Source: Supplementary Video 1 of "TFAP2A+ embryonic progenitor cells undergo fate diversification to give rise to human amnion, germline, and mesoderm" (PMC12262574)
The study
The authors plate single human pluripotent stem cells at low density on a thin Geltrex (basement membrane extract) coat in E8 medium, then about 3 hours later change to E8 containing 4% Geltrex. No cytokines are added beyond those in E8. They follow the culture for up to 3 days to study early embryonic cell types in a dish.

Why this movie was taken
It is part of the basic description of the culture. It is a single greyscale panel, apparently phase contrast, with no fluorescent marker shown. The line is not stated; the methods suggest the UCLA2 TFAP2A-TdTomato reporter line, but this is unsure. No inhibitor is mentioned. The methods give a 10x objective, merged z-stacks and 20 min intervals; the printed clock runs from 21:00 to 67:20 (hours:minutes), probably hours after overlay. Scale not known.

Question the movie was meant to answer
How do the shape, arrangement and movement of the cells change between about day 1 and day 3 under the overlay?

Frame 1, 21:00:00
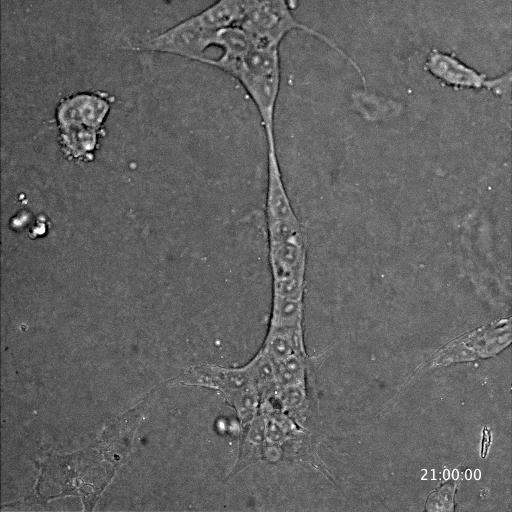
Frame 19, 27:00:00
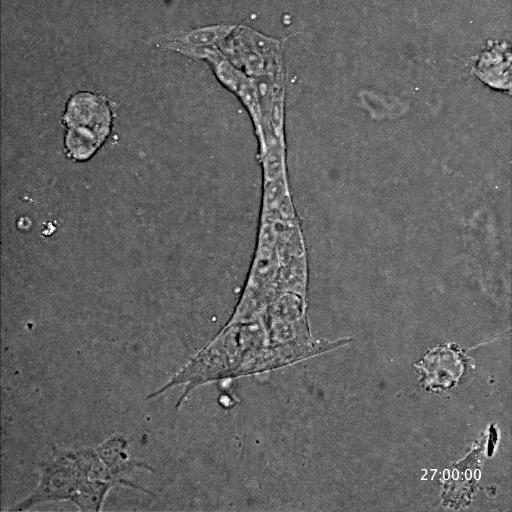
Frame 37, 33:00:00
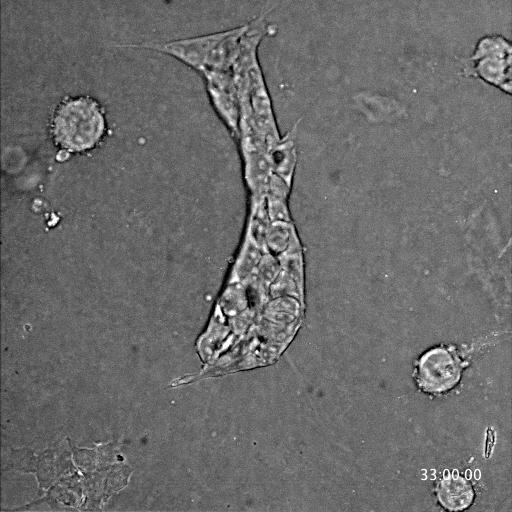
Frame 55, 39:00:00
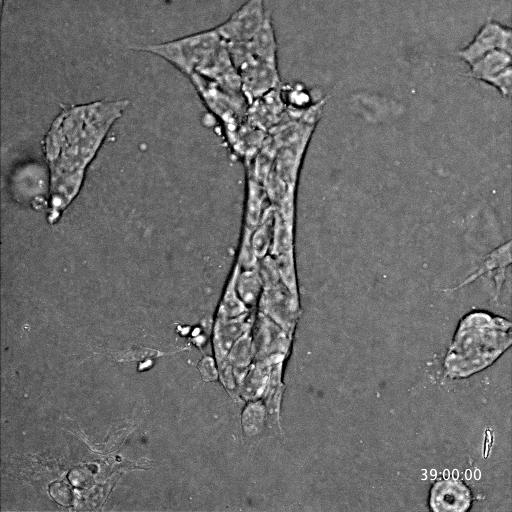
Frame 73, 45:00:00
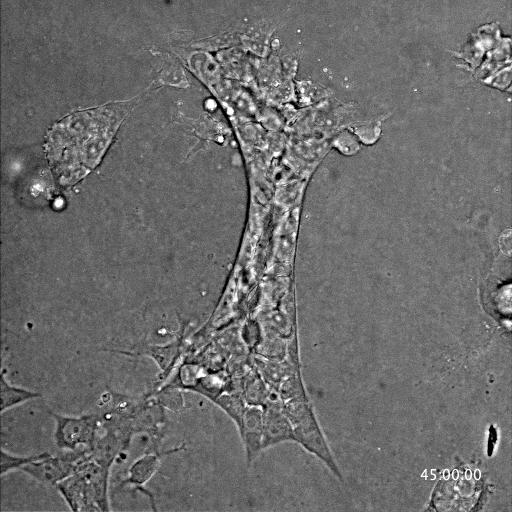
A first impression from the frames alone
The re-extended foot anchors almost where the foot stood a day earlier. Seen: at 22 h the lower group ends in corners on the substrate. By 27-33 h the margin has withdrawn from that ground and recoiled. At 44:40-45:00 the new foot has corners at nearly the same places relative to the fixed dark debris nearby, and one point stays close to its site for much of the remaining movie. Inference: adhesion remnants, retraction fibres or laminin/fibronectin left by the first occupation may form a footprint that guides return. This would explain repeated anchoring at a few spots on a nominally uniform coat. Chance alignment along the strand axis is the main alternative.

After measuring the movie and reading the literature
Stem cell strand re-plants one corner after retreating
One strand of human stem cells pulled its foot back and stretched it out again about a day later, with one of four scorable old anchor points re-used to within a few pixels, which is too little to show that the cells follow a trace they left behind.

The movie shows one strand of human pluripotent stem cells with a broad lower foot. At 21-22 h the foot ends in pointed corners. It collapses at 22:20-23:40, shrinks to about a third of its area by 33 h and recovers by 45 h. Fixed marks move about 3 px or less after frame 2, so outlines can be compared directly.

Withdrawal and return are seen. Re-use of anchor points is not general: of four old points that could be scored, one was closely re-used. The lower right corner at 45 h is 4 px from its place at 21:20. The lower left is 26 px off, or about 10 px from the end of its last retraction fibre. Two points on the right edge were not re-used. The first returning tip, at 35-37 h, landed between the old corners. The right tip later moved 3 to 42 px from the old site and retracted once near 52 h.

The best sign of guidance is a thin process at 42:20-42:40 reaching the old right corner ahead of the cell body. It lies on a line also detected at about 22 h and not detected from 29 to 40 h. That test is weak: it was fitted on frame 66, it misses some frames with a visible point, and the early line may be the corner spike. Under assumed random regrowth along the axis, a match as good arises in about 1-25% of trials, depending on measure and scatter, before allowing for choosing the best frame and corner.

Other movies do not repeat strict re-use (0 of 2 scorable fields). In media-4 a cluster withdraws, leaves faint fibres and extends again along them within hours. In media-7 the foot falls short of its old corners. Staining, ablation and blind scoring of many strands are needed and cannot be done here.

Methods suggest why the feet withdraw: ROCK inhibitor is removed 24 h after seeding, about 21 h after overlay. This is inference, since the clock origin is not stated. Fig. 1, Extended Data Fig. 1 and the passages read do not describe the return; Figs 2-5 were not opened.

The nearest known work shows epithelial cells guided by their own footprints and dividing cells respreading along retraction fibres. What is left as new is one corner of one strand. I judge same-axis regrowth with partial coincidence about 60% likely and footprint guidance about 25%. The mechanism is untested.

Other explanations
(1) Footprint or retraction-fibre guidance, about 25%. FOR: the line at frames 3-4 coincides with the process at 66 (limits stated above); a left retraction fibre near (241-246,440-460) is visible to about frame 21; media-4 re-extends along visible fibres within hours; footprint memory is known in other cells. AGAINST: 1 of 4 points re-used, 0 of 2 other fields with strict re-use, first landing elsewhere, no line detected on the right path at frames 25-58. Phase contrast cannot see laminin, fibronectin or thin membrane, so a molecular footprint is not excluded.
(2) Fixed local feature of the coat, about 7%. FOR: specks and faint streaks persist. Texture persistence between time windows is r 0.24-0.45 on vacated ground against 0.06-0.24, 0.11-0.31 and 0.04-0.15 in three never-covered areas, so higher than these. AGAINST: a fourth never-covered area gives 0.41-0.60, and at the right corner itself r is only -0.05 to 0.18. The higher texture could equally count mildly for a remnant.
(3) Drift, splicing or display artefact, under 3%: registration is stable and motion is continuous.
About 5% is left for causes not considered, such as pull from neighbouring cells.

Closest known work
PMC8257581, opened, nearest: single MDCK, Caco2 and RPE1 cells are guided by long-lived footprints; deposited fibronectin and laminin shown for MDCK. Same: return to previously occupied substrate. Differs: single cells, many trajectories, conditioned-substrate test, attraction to an area rather than a point.
PMC7614879, opened: daughter cells respread along retraction fibres into the mother's footprint. Same: fibres as shape memory, much like media-4. Differs: mitosis, continuous fibres, short interval.
PMC10431708, not opened (abstract): fibroblast membranous tracks guide cancer cells.
PMC2500174, not opened (opening): Rho-Rock-myosin in pluripotent colony integrity; background only.
Left as new: one multicellular pluripotent strand, one corner re-used after about a day, with no cause shown. Searches on pluripotent colonies, footprints and overlays gave no direct match.

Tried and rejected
Automatic tip extraction was noisy and after about frame 95 unreliable, because neighbouring cells touch the foot; hand-read tips were used, not blind. Streaks in averaged images were not accepted as a footprint: texture persistence exceeded three never-covered areas but not the fourth. The line test was negative at frames 25-58 but also missed frames 1-2 and 67, so it cannot rule out a remnant. Large-area registration fails late. Media-6 could not be opened.

